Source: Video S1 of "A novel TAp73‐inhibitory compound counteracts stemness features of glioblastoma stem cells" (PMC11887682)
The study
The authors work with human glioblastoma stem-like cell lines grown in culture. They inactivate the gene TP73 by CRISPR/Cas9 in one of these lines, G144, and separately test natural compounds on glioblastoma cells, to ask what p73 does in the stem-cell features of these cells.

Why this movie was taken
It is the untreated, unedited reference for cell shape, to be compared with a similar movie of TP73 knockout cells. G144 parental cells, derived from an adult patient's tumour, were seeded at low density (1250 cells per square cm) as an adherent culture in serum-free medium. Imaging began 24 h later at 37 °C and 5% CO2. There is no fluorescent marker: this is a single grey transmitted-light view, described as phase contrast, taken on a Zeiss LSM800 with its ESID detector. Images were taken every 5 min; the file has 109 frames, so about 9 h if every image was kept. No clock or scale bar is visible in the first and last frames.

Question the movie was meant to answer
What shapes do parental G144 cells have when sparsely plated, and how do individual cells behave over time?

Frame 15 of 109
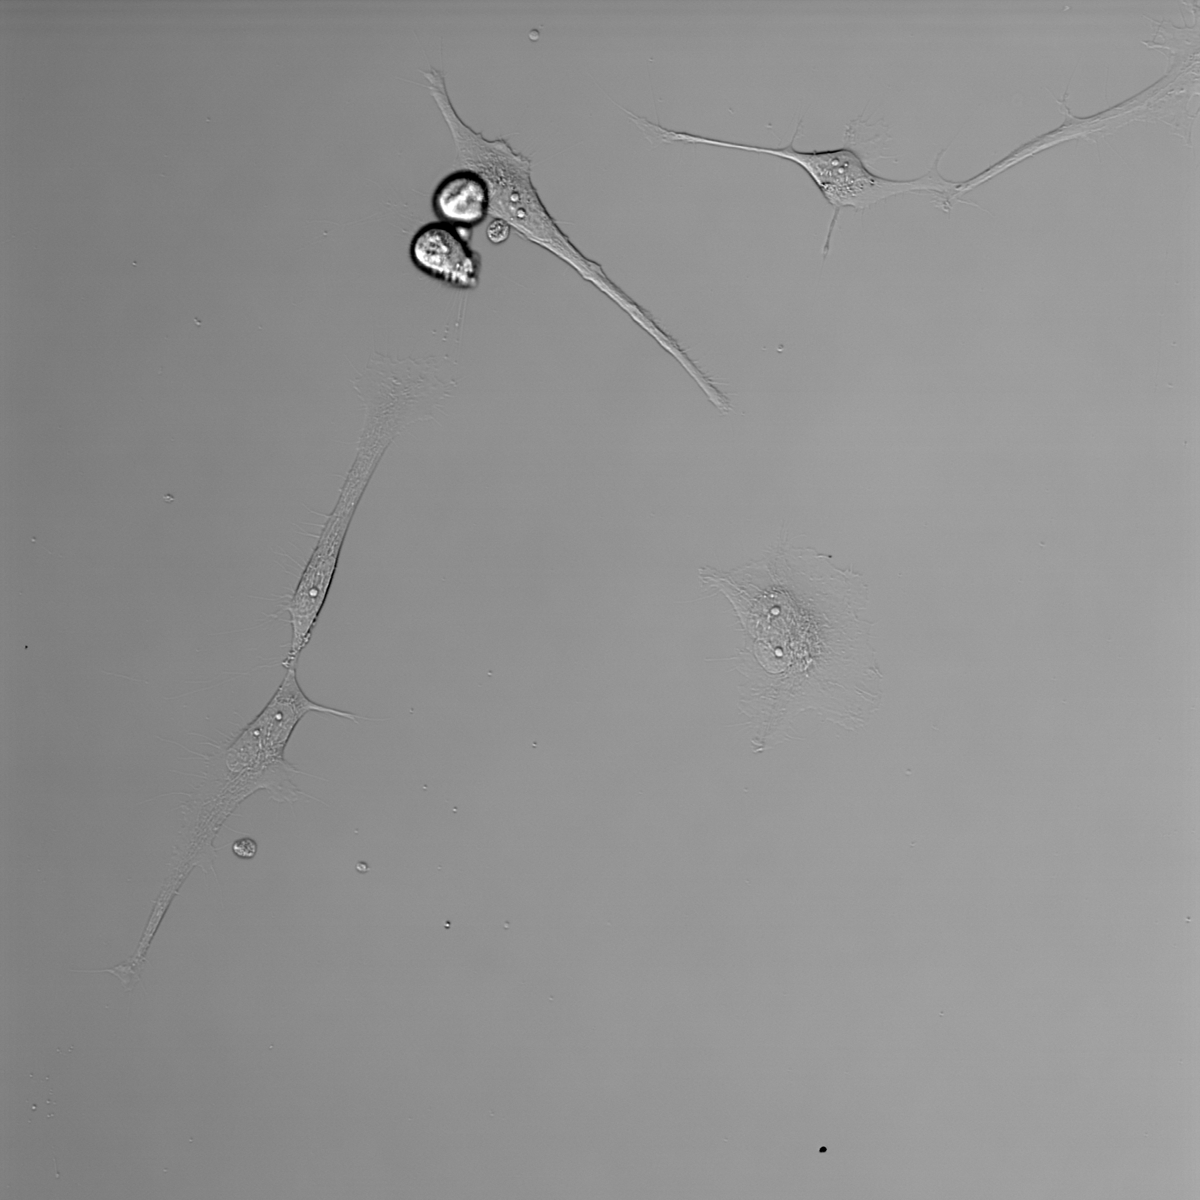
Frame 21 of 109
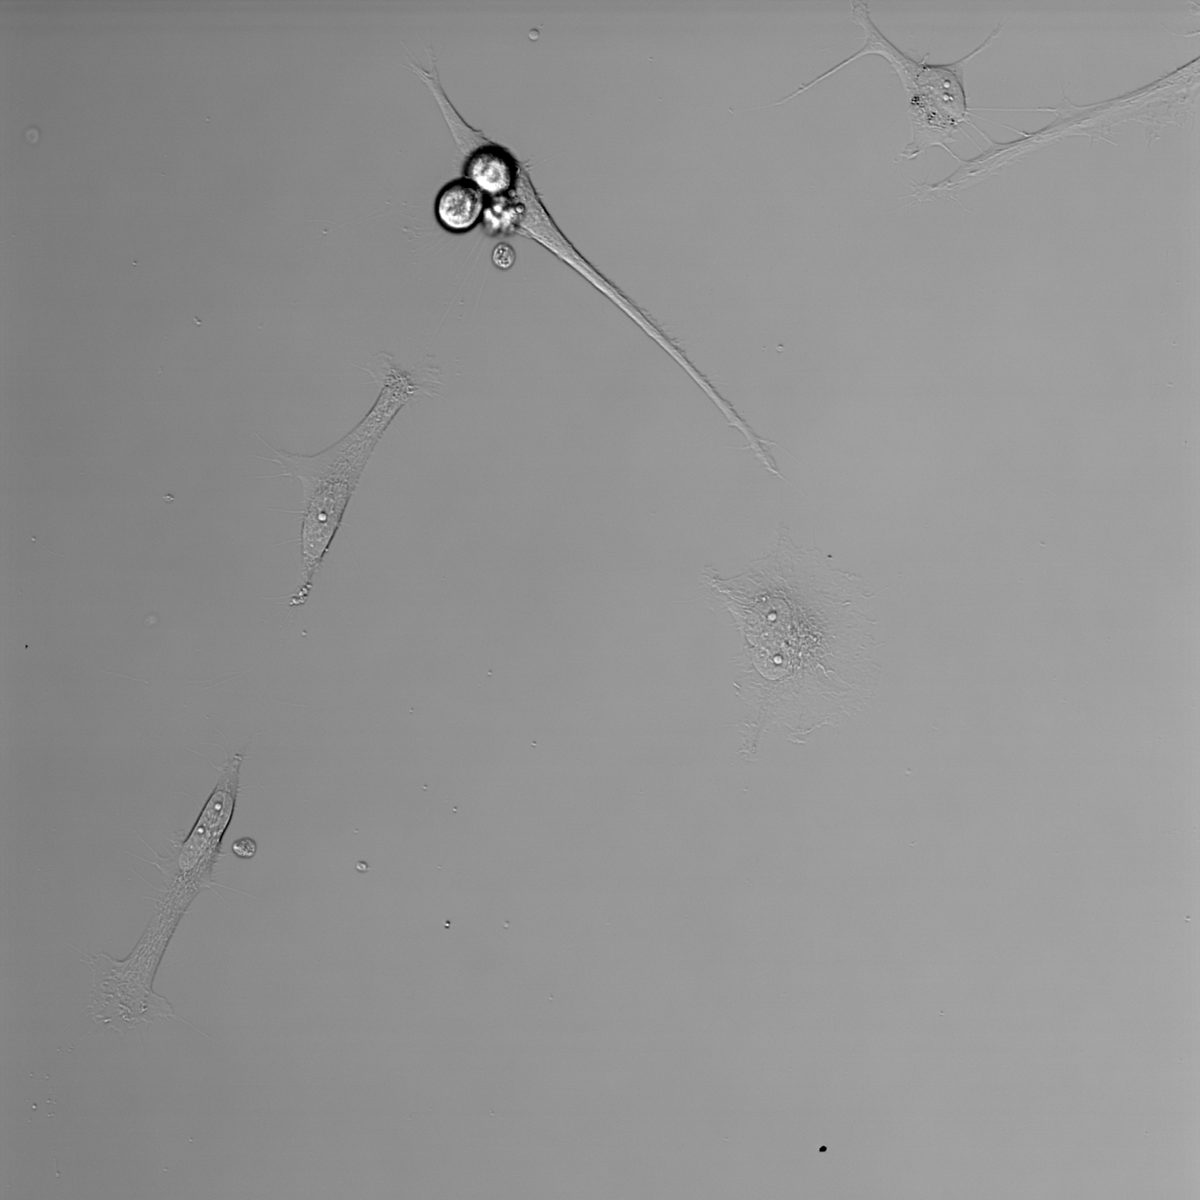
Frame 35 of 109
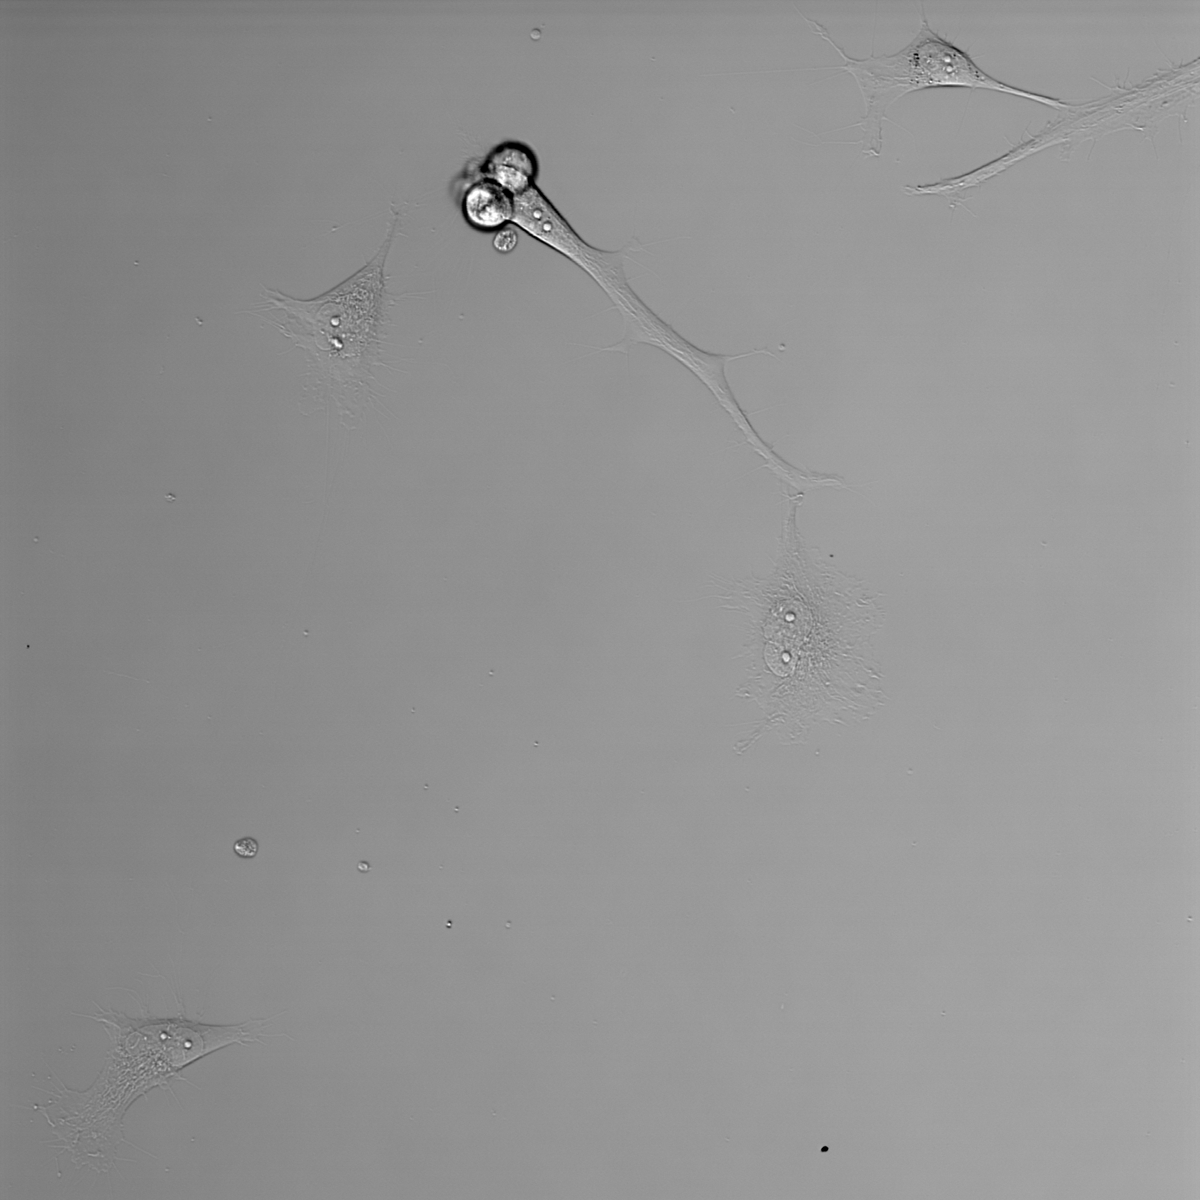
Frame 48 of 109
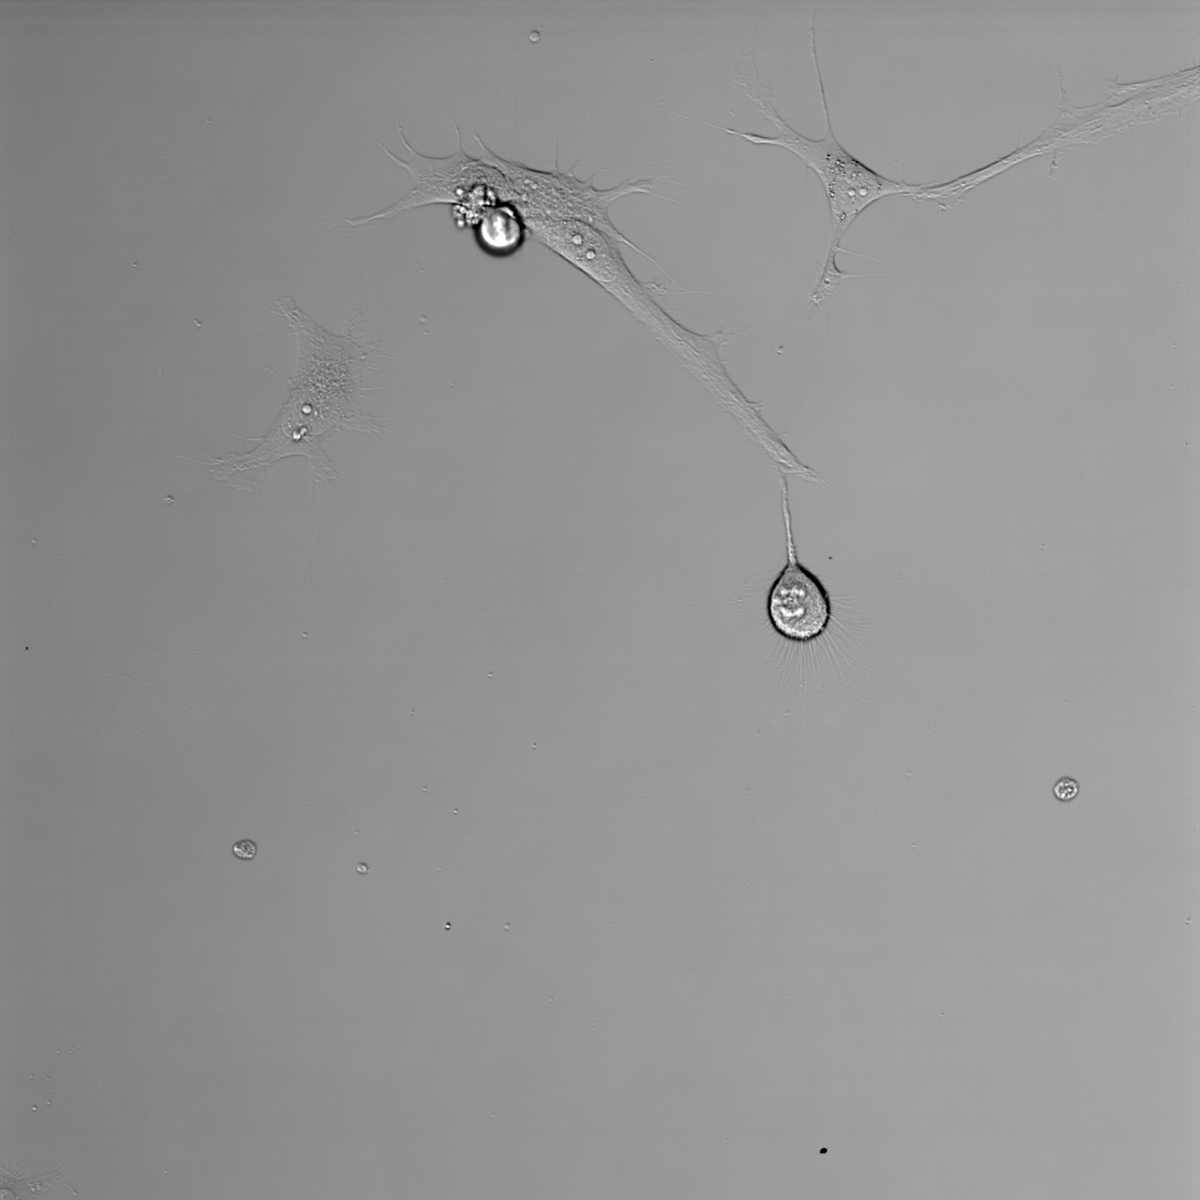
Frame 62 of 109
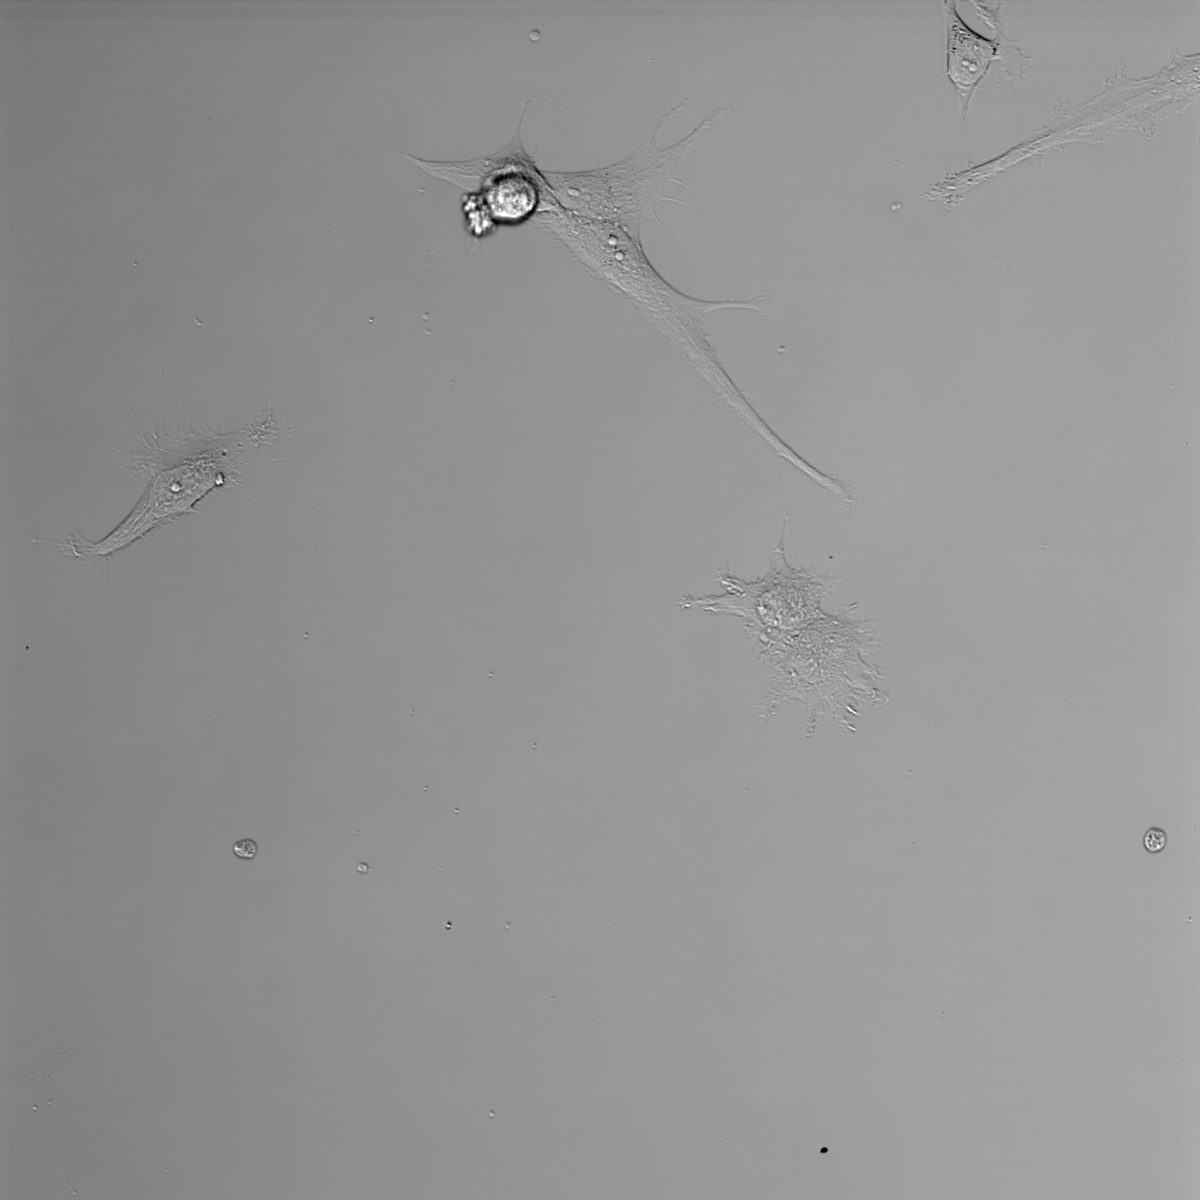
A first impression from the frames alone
A cell shows a plate-like bar, then a bleb storm like the one at mitotic exit, but neither visibly divides nor spreads in more than 8 h. Seen: the spread granular cell rounds between frames 4 and 10 and is smooth by frame 19. A bright bar crosses it at frames 47-48, the bar is gone at frame 50, beads and blebs crowd its surface at frames 50-53, and it is smooth again at frame 56. It stays round to frame 109. Known: cortical blebbing is common at mitotic exit, and the two dividing cells in this movie also bleb at that point. Inference: the cell may have left mitosis (slippage or failed cytokinesis) but been unable to re-spread because it sat on another cell and not on the substrate. Prolonged arrest, a plate turned face-on, or slow death remain possible. A re-spreading defect uncoupled from the mitotic clock would be more unusual than simple arrest.

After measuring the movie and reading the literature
Stalled round cell; source of bubbling unclear
One tumour cell that rounded up beside other cells stayed round for about eight hours without visibly dividing, but a bubbling lump already touching it makes its own burst of bubbles unsafe as a sign that it left division.

The missing test comes first: chromatin, cyclin or death markers would be needed to tell arrest, slippage and death apart, and this unlabelled movie has none. One of my own tests also failed. I had taken a flat texture signal around the cell as evidence against new blebbing, but the same measurement misses the first blebs of a cell that is plainly dividing. Measured at the rim, texture rises on the upper side of the cell in question at frames 50-53.

What is seen is one cell. It retracts from frame 6, is round by frames 9-10 and remains round to frame 109, about 8 h at the stated interval, without visible division or spreading. Its radius hardly changes. A bar crosses it at frames 43-48, as strong as the plate in the isolated dividing cell, and is gone at 49.

Neither sign proves mitotic exit. The first round cell loses an equally strong bar over frames 2-7 without blebbing and divides only around frames 36-38, so a plate can simply turn face-on. That is one control of one.

The first reader also missed a separate beaded lump that touches the cell before the storm. Its signal slides around the upper side as the beads appear, is lost at 55-58 and is found at the lower left from 59. Beads lie mainly on that upper side, and the lower quadrant does not change, while the isolated cell blebs around its whole outline. Against this, beads spread wider than the lump and a few stand apart from it. I think the lump supplies most of the beads (about 60%), but the cell may well bleb too (about 50%). Similar rings at 86-88 and 108-109 are visual only. The lump may be a lobe pinched from the cell at frames 15-18, but it is lost from view at 29-30, so its origin is not shown.

Still-arrested (about 40%), slipped (about 35%) and slowly dying remain open. Both perched cells were slow and the one substrate-attached cell took about 50 min: three cells, no test of cause.

The paper passages found use the movie only for cell shape; Figs 1, 2, 5 and 6 and supplements s003 and s004 show nothing of this. Fig. S1F was not available. The nearest work I opened, PMC9030014, already reports mitotic delay and failed division in non-adherent fibroblasts. What is left is a single case in another setting and a caution about reading blebs.

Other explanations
1) Mitotic slippage or failed cytokinesis without re-spreading (first reader), about 35%. For: bar lost at frame 49, then rim texture rises; some beads away from the lump; circular outline inside B at 75, 95 and 103 could be a nucleus. Against: a similar ring at 51 could be a face-on plate; A lost its bar without exiting; lump confounds the beads; no furrow seen. The needed chromatin or cyclin marker does not exist here, so untested.
2) Slow death, about 20%. For: B is small (24 vs 31 px radius, about 46% of D's volume if spheres), with a blebbing lump attached. Against: steady radius, bright rim, no fragmentation. No death marker.
3) A very unequal division at frames 15-18 with the lump as sister, about 5%. For: pinching about 40 min after rounding. Against: no plate seen before it, plate-like bar in B later.
4) Focus, splice or tracking artefact: unlikely; even frame differences in those sampled at 40-60 (1.97-2.37), B followed in all frames. Focus does blur the lump.

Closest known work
Nearest: PMC9030014 (opened, passages). Non-adherent fibroblasts are delayed in prometaphase and many end binucleate or stuck in prometaphase; slippage or death proposed. Same: poorly attached mitotic cell delayed and not dividing. Different: synchronised fibroblasts off substrate, not an untreated tumour cell on neighbours. Left as new: only the setting, and the warning that an adjacent blebbing lump can look like mitotic-exit blebbing.
PMC10104879 (opened, passages): mitotic cells do not spread on matrix and hold to neighbours; no arrest or bleb fate.
PMC6702736 (opened, passages): detached fibroblasts stall late in cytokinesis and can become binucleate on furrow regression; no furrow was seen in B.
PMC10620154 (opened, passages): light prolongs mitosis; fluorescence in RPE1, light dose here unknown.
PMC7098889, PMC6450912 (abstract only): drug-induced slippage. PMC7614879 (abstract only): Ras alters re-spreading.

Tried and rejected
Outer-annulus texture as evidence against new blebs: withdrawn, because it misses D's first blebs. Rim texture is itself a weak detector (D 9.0 at frame 55 to 10.2 at 56). Second-moment bar score too noisy, replaced by strip contrast. Tracing the lump to B's lobe of frames 15-18: seen beside B to about 28, lost at 29-30, a blurred body beside A at 31-35, then A's blebbing daughters confuse it at 36-38, so origin is not shown. Late bar scores of 60-61 not accepted as plates because the lump overlaps or adjoins.

